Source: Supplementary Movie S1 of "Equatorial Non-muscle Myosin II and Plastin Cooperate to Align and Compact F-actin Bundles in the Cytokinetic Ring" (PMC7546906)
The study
The authors film one-cell C. elegans embryos during cytokinesis and test what cortical flows, non-muscle myosin II (NMY-2) and the F-actin crosslinker plastin (PLST-1) do in contractile ring assembly.

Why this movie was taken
It compares single and combined perturbations of myosin and plastin. Four rows, one embryo each, top to bottom: wild-type; wild-type with nmy-2 RNAi (partial myosin depletion); plst-1(prt89), a mutant with a premature stop codon in plastin; plst-1(prt89) with nmy-2 RNAi. Columns, left to right: LifeAct::GFP (green, F-actin), NMY-2::mCherry (red, myosin), merge. The view is the cell cortex: maximum projections of seven z-sections 0.5 µm apart, every 5 s. The clock is minutes:seconds from anaphase onset (0:00) and runs to 11:00. Recordings differ in length; a row is black after its recording ends. Scale bar 5 µm.

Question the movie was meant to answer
How do the distribution and orientation of cortical F-actin, and the myosin signal, change over time after anaphase onset in each condition, and does the embryo divide?

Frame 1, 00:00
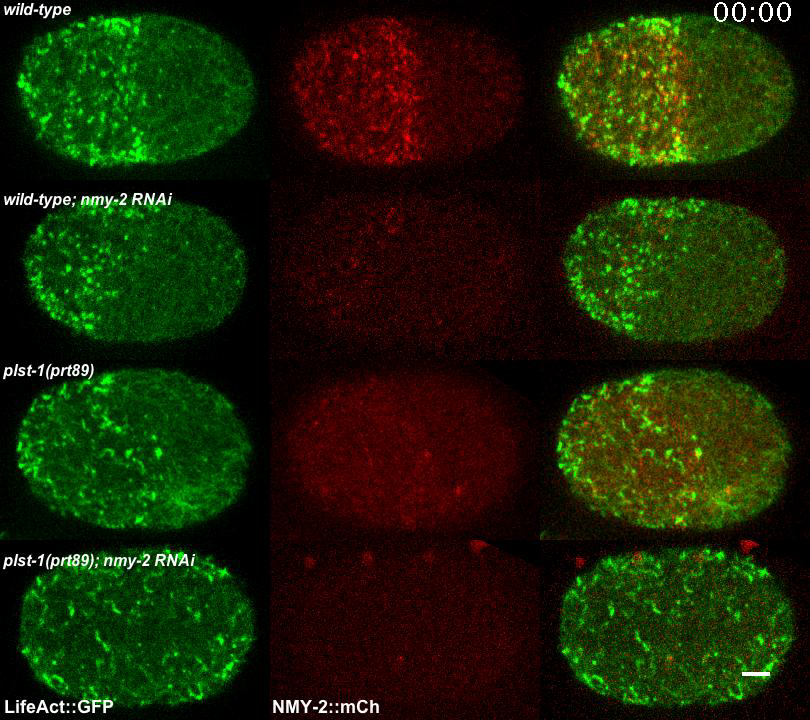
The one-cell C. elegans embryo is about to divide using its cortex, a thin actin network under the membrane. NMY-2 motors pull on the filaments and plastin crosslinks them, which probably lets local pulling spread across the network. In wild-type embryos, known work shows that polarizing flows gather actomyosin anteriorly. After anaphase onset, spindle signals activate RhoA at the equator, and cortical flow and local assembly then build and align a contractile ring. The experiment asks what happens when the motor, the connectivity or both are weakened.

At anaphase onset no embryo has a furrow. The wild-type cortex is already polarized, with dense F-actin and NMY-2 foci filling the anterior half and ending sharply near mid-embryo. After nmy-2 RNAi, cortical NMY-2 is almost at background, yet F-actin puncta remain anterior, so enough myosin probably acted earlier, or residual motor suffices, to polarize the cortex. Without functional plastin, F-actin forms sparser, more elongated clusters with a ragged anterior bias, and NMY-2 is mostly a diffuse haze with few foci, suggesting that crosslinking helps to concentrate the network. In the double perturbation, short, scattered actin bundles cover both halves with no clear polarity, which fits failed earlier flow.

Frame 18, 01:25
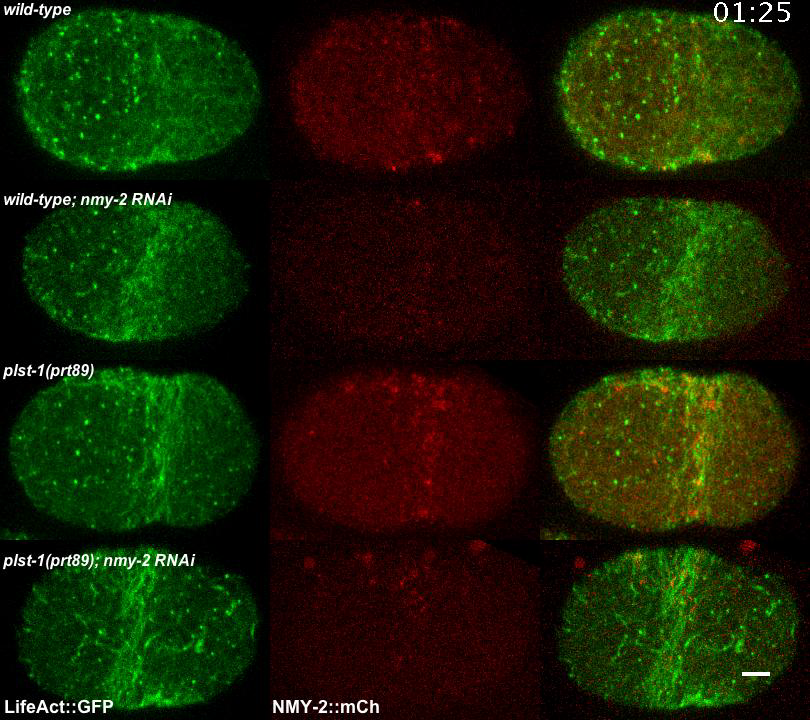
Over these 85 seconds all four embryos move from the polarity-phase cortex toward an equatorial F-actin zone, as expected if spindle signals now activate RhoA there. In wild type, the anterior NMY-2 foci gradually dissolve and actin puncta thin out, while a fine actin band appears at the equator of an almost still cortex, with only a slight indentation. After nmy-2 RNAi, anterior puncta also fade, so this remodelling does not need full myosin levels; a broad, slanted meshwork forms, but no clear furrow.

Both plastin mutants show clearly transverse bands by about 0:55, before wild type, but cortical rotation helps to bring them into view. In plst-1(prt89) the whole visible cortex turns at roughly 30 µm/min from 0:20 to 0:40, carrying actin and NMY-2 patches in from one side; shallow ingression has begun by 1:25. The double-perturbed cortex turns the opposite way at 11 to 16 µm/min until about 1:00, and its one-sided actin zone advances at that speed until it meets a second patch near the far edge, despite scarcely detectable NMY-2. Chiral whole-cell rotation is known in dividing zygotes (PMC4269833), and compression enhances cortical rotation (PMC6803361). The early bands may therefore partly be one-sided zones turning toward the viewer, rather than filaments reorienting faster.

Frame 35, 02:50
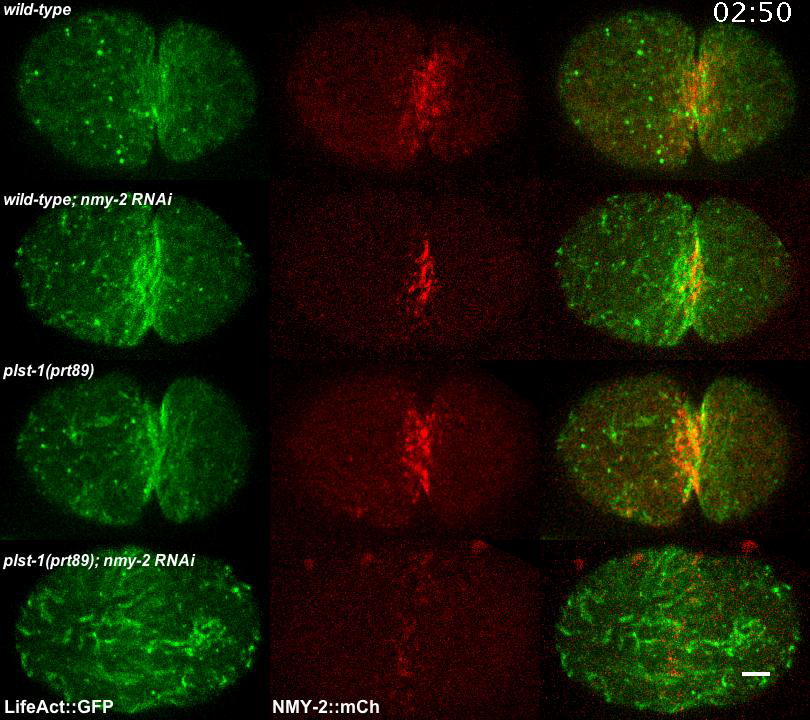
Three of the embryos now turn their equatorial zones into contracting rings, while the double-perturbed embryo loses its band. In wild type, NMY-2 appears at the equator by 1:30 to 1:40 and builds up as F-actin alignment doubles by 2:00; furrows cut in from about 2:10. Meanwhile the whole visible cortex rotates at about 14 µm/min (1:40 to 2:20) and posterior cortex flows toward the equator at 6 to 8 µm/min. The NMY-2 dimming at 2:50 may partly reflect the ring moving below the imaged planes.

After nmy-2 RNAi, the slanted meshwork compacts into parallel bundles as well aligned as wild type by about 2:00. NMY-2 rises gradually from about 1:30 into short linear clusters by 2:10, when the furrow forms, and there is little rotation. Residual motor is probably enough when plastin lets its pull spread. In plst-1(prt89), alignment falls by about half between 1:00 and 1:30 before NMY-2 patches consolidate and the furrow deepens; by 2:30 its anterior and posterior halves slide around the axis in opposite directions, a chiral flow also known in polarizing zygotes (PMC4269833).

With both weakened, the band bends, fans out and gives way by 2:40 to bundles lying mostly along the long axis. The cortex hardly rotates then, so the network is reorganizing rather than turning out of view. A faint NMY-2 line at the equator suggests that the spindle signal still arrives.

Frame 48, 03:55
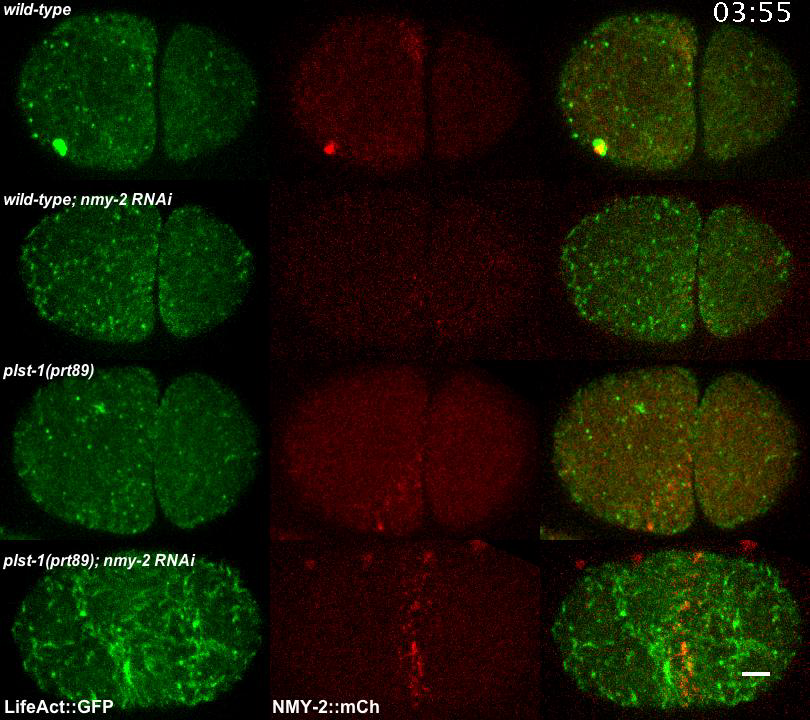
Three embryos have now pulled their contractile rings inward from the surface, leaving an uninterrupted cleft between the larger anterior AB and smaller P1 cells. Full motor dose or plastin is therefore not individually essential for furrowing this far, although ring closure deeper down is not visible. Wild-type cortex flows toward the furrow from both sides at about 3 to 9 µm/min as the NMY-2 band narrows by 3:10 and is lost from view by about 3:35. After nmy-2 RNAi this inflow is slower, mostly under 3 µm/min; residual motor compacts into one tight cluster by 3:20 and disappears only around 3:45. In plst-1(prt89), AB and P1 cortex still slide in opposite directions until about 3:30, and NMY-2 patches straggle into the AB side, perhaps because poorly linked patches are swept along instead of being drawn into the ring.

The doubly perturbed embryo has no furrow, yet its NMY-2 puncta steadily build into a line at the equator, strengthening the case that the spindle signal persists. Its anterior cortex does move toward the equator, at 3 to 4 µm/min, so inflow is not absent. Long-axis bundles give way to a mesh, and from about 3:45 a transverse actin bundle forms, about 3 µm anterior to the NMY-2 line. Inflow can align filaments by compression in this zygote (PMC5117871), which may explain that position. Motor and filaments probably remain too poorly coupled to constrict.

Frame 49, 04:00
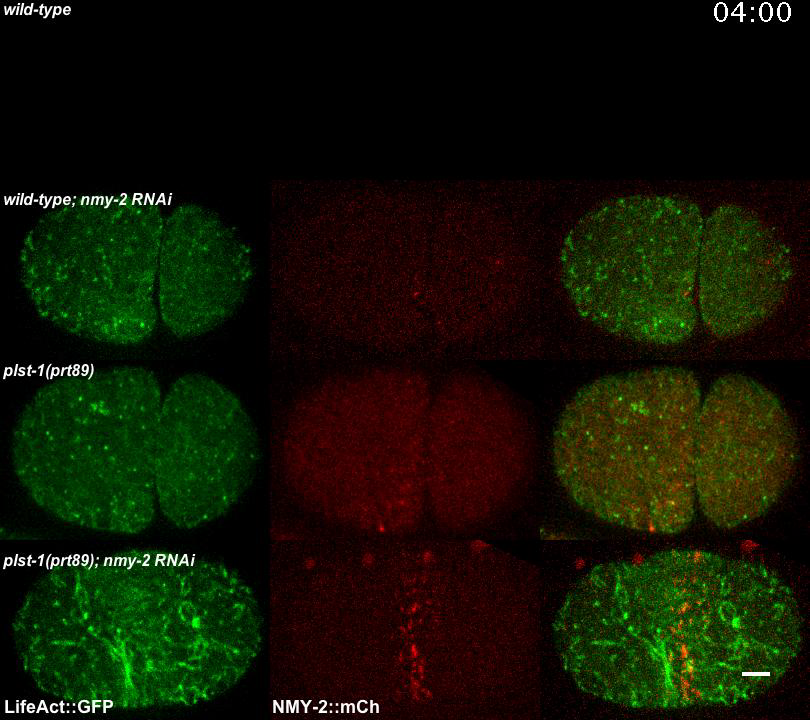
The doubly perturbed embryo holds its equatorial motor line without forming a furrow. Over these five seconds NMY-2 does not change beyond its usual frame-to-frame fluctuation, so the build-up already seen is neither lost nor clearly extended. The transverse actin bundle also keeps its density and still lies about 3 µm anterior to most of the motor. Local bundling therefore persists, though residual NMY-2 or another crosslinker could drive it, and it does not deform the surface. Small actin loops stand out on both sides of the equator. They may be filaments curling in a loosely connected network, or actin around membrane compartments.

The two singly perturbed embryos hold their clefts with little change, and in plst-1(prt89) NMY-2 patches still linger on the AB side. The wild-type recording has ended with its cleft intact, so its ring closure is never shown directly.

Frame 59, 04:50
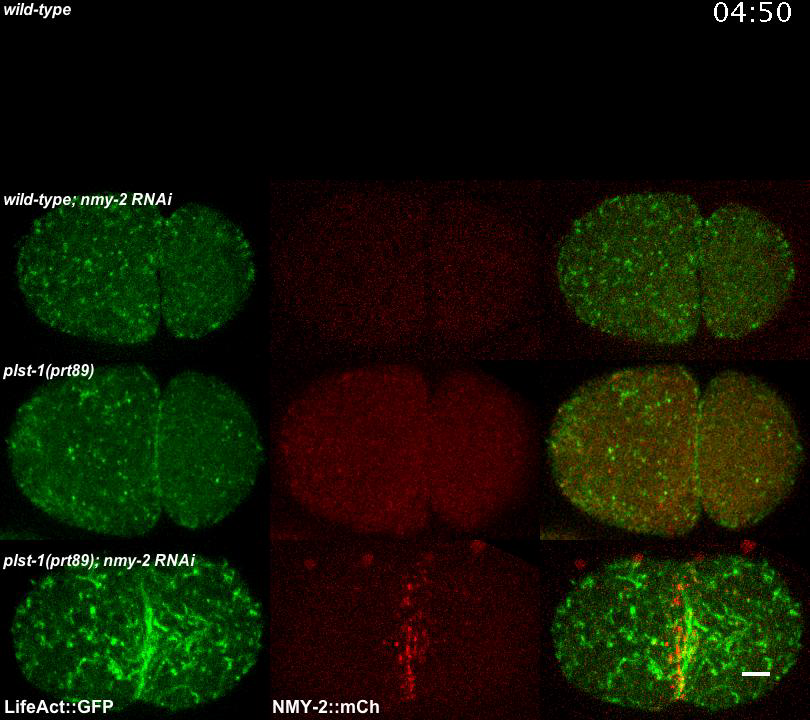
The doubly perturbed embryo now brings its actin and motor almost together at the equator, and its surface begins to dip there. Its strand anterior to the motor splays, by about 4:10 to 4:15, into several loose transverse fibres. From about 4:25 the densest actin instead lies just posterior to the NMY-2 line, and by 4:50 it has gathered there into one dense bundle 1 to 2 µm from the motor, partly overlapping it, with side branches reaching posteriorly. The array therefore switches sides across the motor line instead of simply sliding up to it, so new assembly or capture of posterior filaments where RhoA is active probably contributes. As the bundle forms and NMY-2 rises by about half, a shallow dip of roughly 1.5 µm appears on the side where the bundle meets the embryo edge. Scarce motor can thus begin to deform the surface once filaments lie close beside it, though this is far shallower than the clefts of the other embryos.

In plst-1(prt89), the lingering AB-side NMY-2 patches fade, and a thin actin seam appears intermittently between AB and P1, probably where their cortices press together. After nmy-2 RNAi, the last equatorial NMY-2 spots disappear and the cleft persists.

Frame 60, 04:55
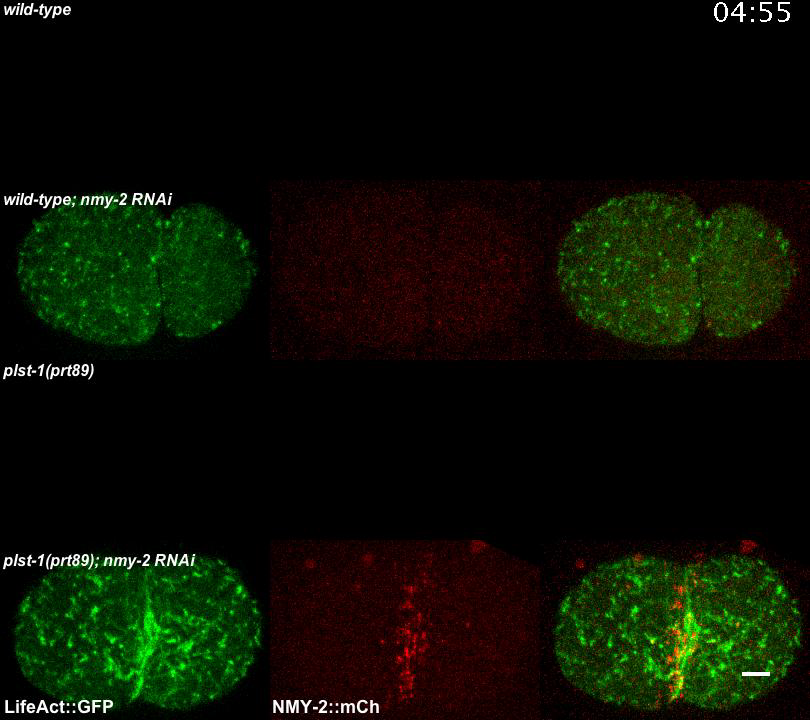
The doubly perturbed embryo keeps its equatorial actin compact while the surface begins to yield on both sides. In these five seconds the transverse bundle becomes slightly thicker without becoming clearly denser, and several posterior side branches shorten or break up, as if their filaments were being gathered into the bundle; turnover could also remove them. NMY-2 stays in a ragged column of similar strength. It overlaps actin toward one end of the bundle, but elsewhere sits about 1 to 2 µm anterior to it. So actin is reorganizing without an obvious rise in motor, consistent with residual NMY-2 pulling or bundling filaments already there. The dip already present at one end of the bundle is now matched by a second one at the other end, each about 1.5 to 2 µm deep. Force is therefore probably reaching the surface around more of the equator, though the furrow is still very shallow.

After nmy-2 RNAi, AB and P1 keep their cleft without equatorial NMY-2. The plst-1(prt89) recording has ended with its cleft intact, so final closure is not shown.

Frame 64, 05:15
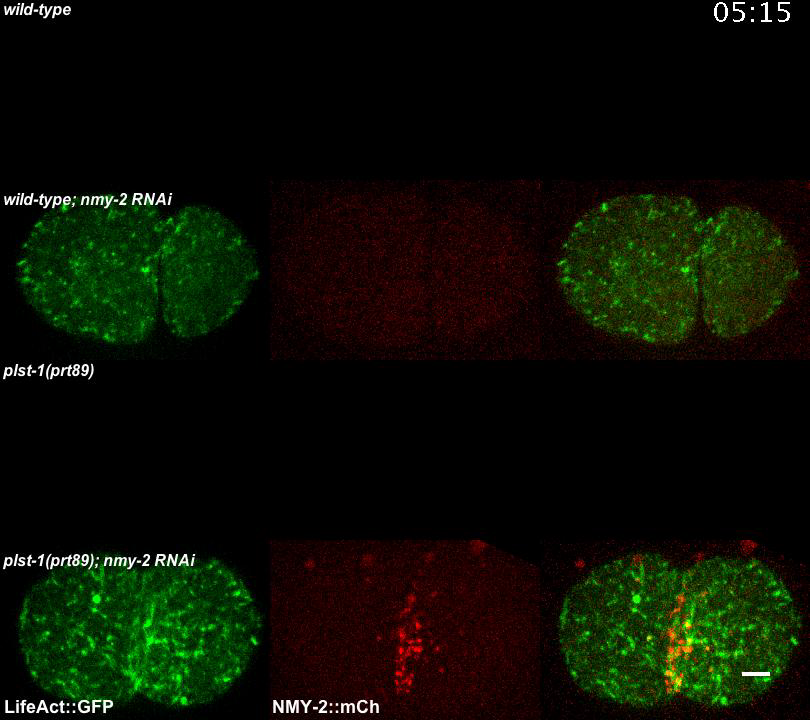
The doubly perturbed embryo deepens the indentation on both sides of its equator to about 2.5 µm, even as its actin bundle comes apart. The bundle is still dense at 5:00, when it lies over the motor column, splits at about 5:05, and by 5:10 to 5:15 has splayed into thin, roughly transverse strands spread over more than twice the width, within a larger mesh. Meanwhile NMY-2 rises by about a third, its foci becoming larger and brighter and clustering among these strands, with a few left posteriorly. Residual motor can therefore probably drive shallow ingression late, without plastin, and a tight bundle is evidently not needed at this moment. Motor pulling may be tearing the weakly crosslinked bundle apart, or filaments may be turning over; part of the bundle sinking below the imaged planes would also dim it. Whether this furrow will hold is still open.

After nmy-2 RNAi, AB and P1 remain separated by a clear cleft without visible equatorial NMY-2, and AB keeps more cortical actin clusters than P1.

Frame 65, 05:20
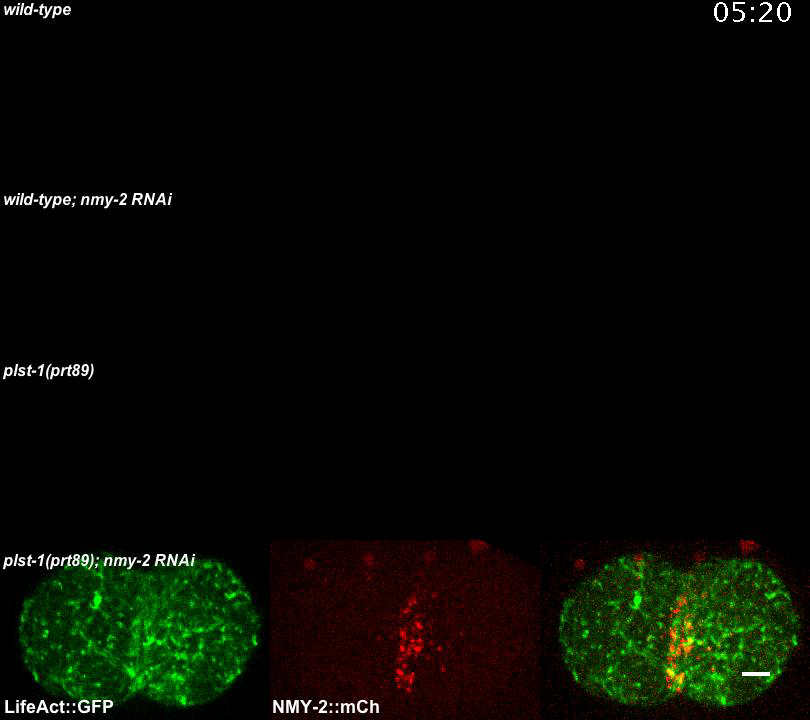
The doubly perturbed embryo holds its shallow indentation while the actin beneath it keeps loosening. Over these five seconds the equatorial strands become finer and more diffuse. Near one notch, several still converge on the indented edge like a fan, suggesting that some tension reaches the surface through a few filaments rather than a continuous aligned band. NMY-2 stays about as strong, but as separate foci in a ragged column several micrometres wide, with a gap between a larger central group and a smaller group near that notch. Each group probably pulls on its local filaments, and without plastin those pulls may not add up around the circumference. The notches are not clearly deeper, so persistence, not progress, is what this interval shows.

The nmy-2 RNAi recording has ended with AB and P1 separated by a clear cleft. Partial motor loss alone therefore allowed deep furrowing, though final closure was not shown. Only the double perturbation remains to be followed.

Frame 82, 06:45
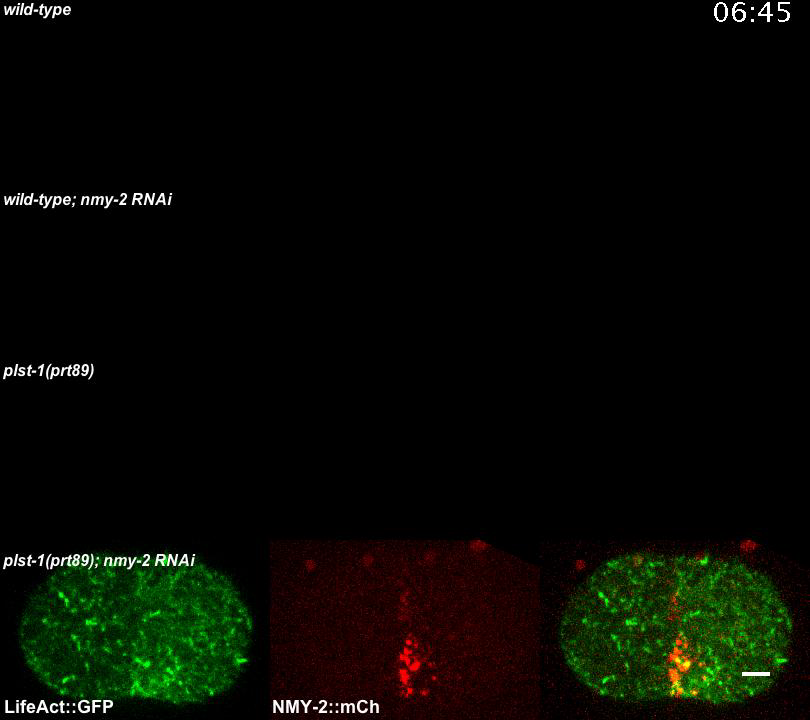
The doubly perturbed embryo loses its shallow furrow, so the late ingression was temporary. The notches are deepest, 2 to 3 µm, at about 5:20 to 5:35, still near 2 µm on both sides at 6:00, and fall to about 1 µm by 6:40, leaving a nearly smooth oval. The equatorial strands also fade, leaving scattered clusters and a fine mesh that is now denser in the posterior half.

NMY-2 does not fail first. Its foci keep growing until about 6:00 to 6:15, and total signal is only about 15% lower by 6:45. But it collects along one side of the equator, leaving a faint trail toward the other. The equatorial cortex is drifting toward that side at about 3 to 5 µm/min, and the motor moves about 3 µm with it in the last minute, so rotation explains part of the asymmetry. Actin clusters overlap the patch from about 5:50, so residual motor probably still gathers filaments locally. Without plastin and with little motor, such foci may collapse into clumps rather than pull together around the circumference, letting cortical tension and internal pressure round the cell up again. One-sided loss of RhoA activity could also contribute. A bright motor patch is evidently not enough to hold a furrow.

From about 6:30 posterior cortex also starts to flow faster toward the equator, near 5 µm/min.

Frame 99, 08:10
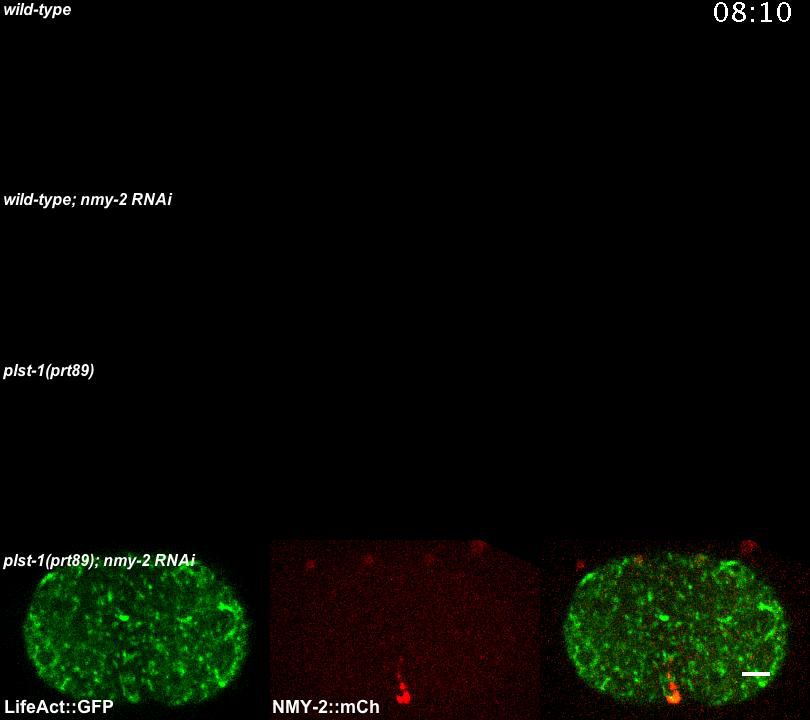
The doubly perturbed embryo now draws its cortex toward the equator without making a furrow. From 6:45 to about 8:00 posterior cortex flows anteriorly at about 6 µm/min and, around 7:00 to 7:45, anterior cortex moves to meet it at up to 5 µm/min, as fast as wild-type cortex flowed into its furrow. A fine actin mesh fills the posterior half, with a sharp limit at the equator around 7:10 to 7:30, then fades by about 7:50 into scattered clusters in both halves and thick, curved bundles near the posterior edge. Little NMY-2 accompanies this mesh, so compression by the inflow and local assembly probably thicken it; the asymmetry persists across a focus change at 7:20, so it is not just defocus.

The motor zone meanwhile withdraws almost completely from view. Its faint trail on one side is lost by about 7:30, while the larger patch shrinks and moves toward the opposite edge, leaving a small, bright clump with a short tail by 8:10. Until about 7:20 the equatorial cortex itself drifts that way at 3 to 4 µm/min, so rotation carries much of the patch; the foci may also be collapsing together because too few filaments link them. The fall in visible signal therefore need not mean an equal loss of motor. Pull from this one-sided clump might drive the inflow, but it is not spread around a ring that could constrict.

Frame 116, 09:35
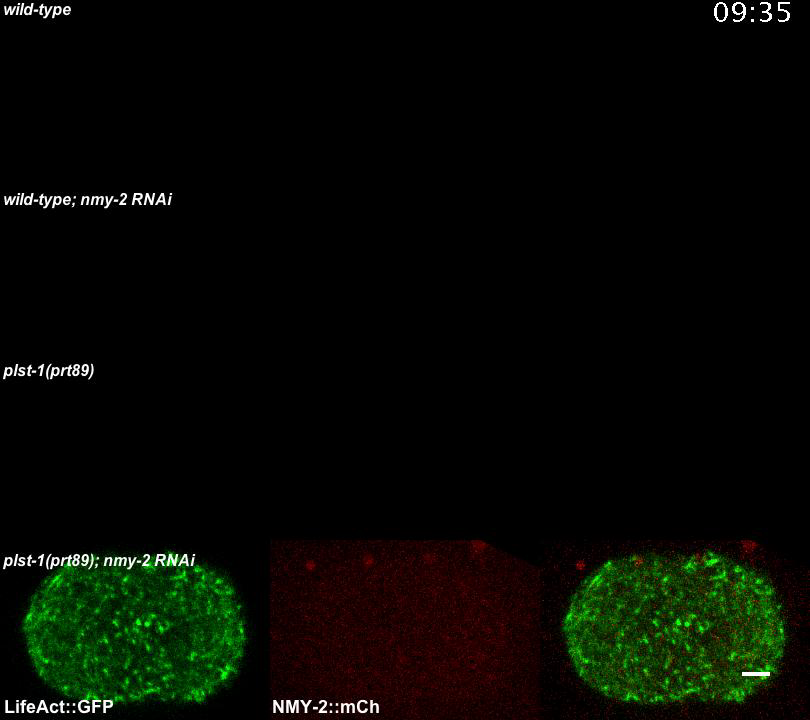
The doubly perturbed embryo now loses its last visible equatorial NMY-2 and remains one undivided cell in this view. The motor clump shrinks at the embryo edge from about 8:20, is almost lost at 8:35, partly returns when the focus is corrected at 8:40, then dwindles to a single spot by 9:05 and a trace by 9:25. Because the diffuse NMY-2 haze changes little, bleaching is an unlikely cause. The equatorial cortex is nearly still between 8:30 and 9:30, so further rotation out of view is also a weaker explanation than before. The motor is probably disassembling as the cell exits mitosis and RhoA activity falls, though the part already around the side cannot be followed. The inflow toward the equator dies away over the same period, from about 3 to 6 µm/min near 8:00 to almost nothing by 9:00, as expected if this motor, or the signal recruiting it, was driving it.

F-actin persists without it, as short clusters and puncta over both halves. Loose groups of clusters appear near mid-embryo around 8:50 and again at 9:35, and bundles near the posterior edge come and go, but neither aligns into a band. Ongoing assembly and turnover probably sustain this cortex. A dip of 1 to 2 µm remains on the side where the clump sat, but with neither an aligned actin array nor detectable motor there, renewed furrowing looks unlikely.

